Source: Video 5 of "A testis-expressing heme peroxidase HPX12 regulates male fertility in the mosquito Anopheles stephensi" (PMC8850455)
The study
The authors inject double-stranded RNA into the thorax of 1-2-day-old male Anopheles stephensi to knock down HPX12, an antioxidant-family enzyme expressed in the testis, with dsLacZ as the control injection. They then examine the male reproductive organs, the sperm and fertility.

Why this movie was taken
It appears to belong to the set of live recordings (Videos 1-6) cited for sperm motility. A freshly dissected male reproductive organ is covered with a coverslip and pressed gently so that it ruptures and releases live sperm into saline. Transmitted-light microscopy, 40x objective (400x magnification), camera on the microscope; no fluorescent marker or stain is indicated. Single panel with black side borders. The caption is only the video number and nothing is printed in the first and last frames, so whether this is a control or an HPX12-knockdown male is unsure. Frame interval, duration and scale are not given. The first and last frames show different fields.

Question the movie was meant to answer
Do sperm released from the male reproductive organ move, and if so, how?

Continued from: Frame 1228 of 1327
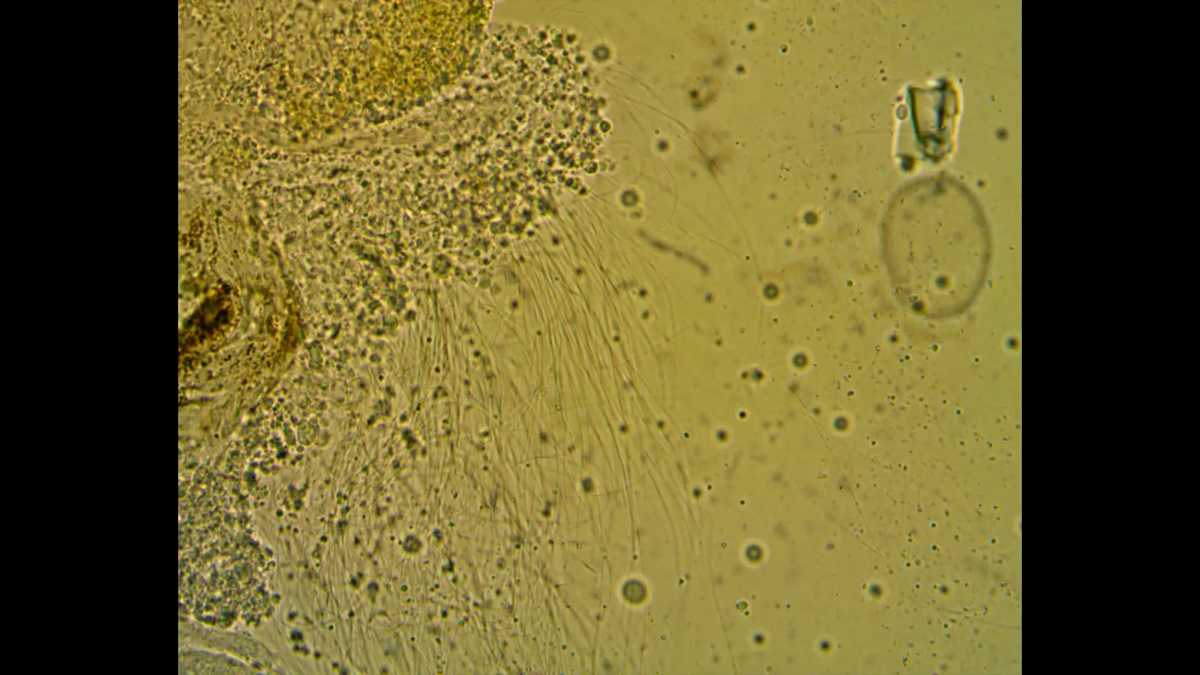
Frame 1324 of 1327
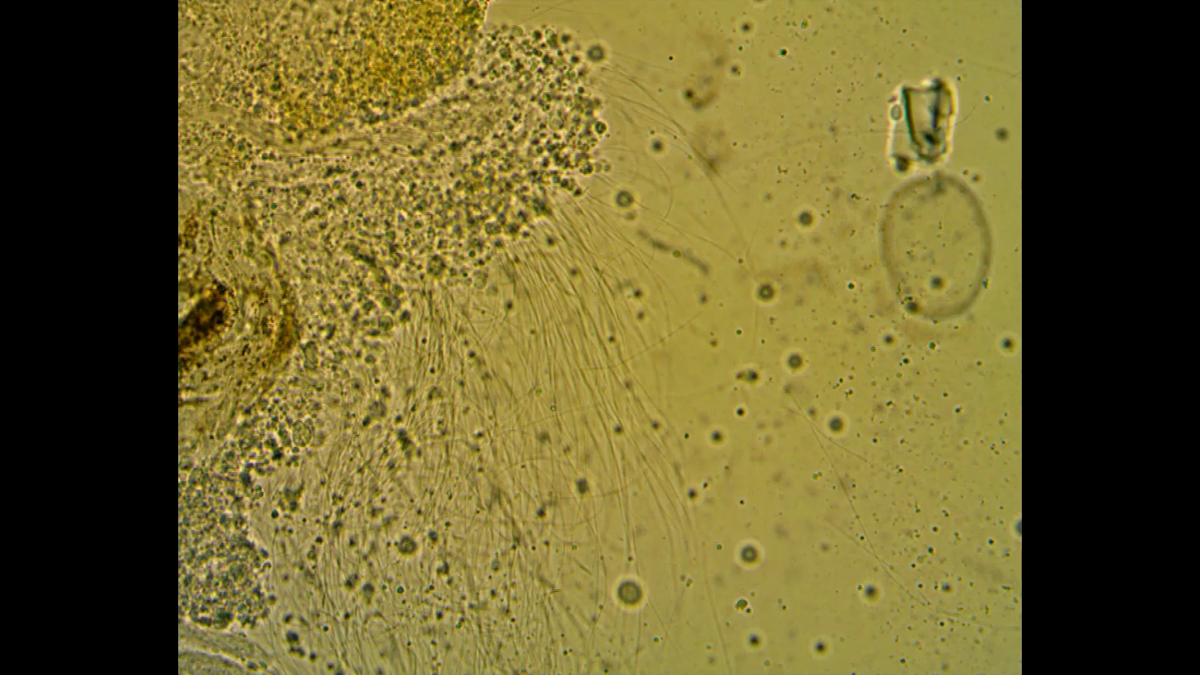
The sperm end the recording quiescent. Over this last stretch the fan along the torn tissue keeps its spacing and bends, the threads from the tissue's far tip keep their arcs, and the sperm that had worked its way out of the sheaf still projects from it without advancing. Tails, tissue, droplets and the angular fragment shift sideways together, with slight wavering, by less than a fine granule's width while the ring stays fixed, which is slide drift. Some tails crossing the fan become easier to trace, as does the distant thread, where a second thread seems to diverge; a slight focus change explains this better than bending.

Fine granules in open saline continue to drift slowly away from the tissue while larger droplets keep their spacing, so the fluid still moves, with no sign that a tail stirs it.

Stillness is therefore the state of most visible sperm, packed and isolated, and in this newly exposed region too. The brief activity in the inner sheaf shows that it is not universal. The movie cannot tell missing activation from lost ATP, damage or sticking in the quiet majority, nor control from HPX12 knockdown.

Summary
Mature *Anopheles stephensi* sperm, almost all flagellum, were released when the male tract was ruptured. Their tails lay in an ordered fan along torn tissue, with single threads in open saline. In mosquito sperm generally, ATP-driven dyneins slide axonemal microtubules to bend the tail.

Most sperm were quiescent throughout: loops, crossings and isolated threads held their shapes. There was one clear exception. In the inner sheaf beside the torn tissue at least one flagellum bent repeatedly (frames 586-622 and about 646-868, probably earlier). A thread then pushed across the sheaf (about 868-898) and projected into open saline. After about frame 910 that place was still, and the projecting thread only swayed slowly. The large displacements (451-466, 493-586, 622-646 and 1210-1234) carried sperm, tissue and droplets together, so they were stage movements, and blur only made tails look straighter.

Fine granules drifted together, first along the sheaf and later away from the tissue, so the saline flowed slowly as well as allowing Brownian motion. Axonemal bending was probably off or very weak in most sperm, but not in all. Missing activation, lost ATP, damage and sticking, including oxidative damage after HPX12 loss, remain possible.

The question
A few sperm moved, and most did not. The best evidence for movement is the repeated reshaping of a flagellum in the inner sheaf at frames 646-868, then the thread advancing across the sheaf at 868-898, while neighbouring tails and droplets were steady and focus was constant. Image-to-image change at that place was several times that of the nearby sheaf, and fell to the same low level after about 910. The best evidence for general quiescence is frames 1-340 and 910-1204, in which packed and isolated tails kept their courses. Frames 454, 628, 634 and 1216 show stage displacement, and blur prevents a test of beating. The picture refreshes only about every six frames, so beat frequency and waveform cannot be measured and fast, tiny beats could be missed; real time and scale are unknown. The movie does not show whether the male was a control or a knockdown, so it says nothing by itself about HPX12.

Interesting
One sperm bends, frees itself from the sheaf and then stalls (646-910). I am confident of the movement, less sure that it is one cell throughout, and unsure why it stops: snagging, adhesion or exhausted ATP. High-speed imaging, a viability dye and added ATP on permeabilized sperm would separate these, and counting such sperm in known control and knockdown males would test HPX12.

Most sperm stay aligned and still after release, drawing together at the tissue edge (1144 and 1324). They may be held by a matrix, by tangled ends or by unruptured tissue. I am confident of the order, unsure of its cause. Nuclear and membrane dyes would show which ends are anchored; mild protease or gentle flow would test for a matrix.

Packed round bodies of mixed size lie where the fan begins, close to the active sperm (808 and 1324). If they are accessory-gland secretion, local activation near the tissue is a possibility, but this is a guess; germ cells are an alternative. Nuclear stain and gland-protein antibodies would identify them, and adding gland extract during high-speed imaging would test activation.

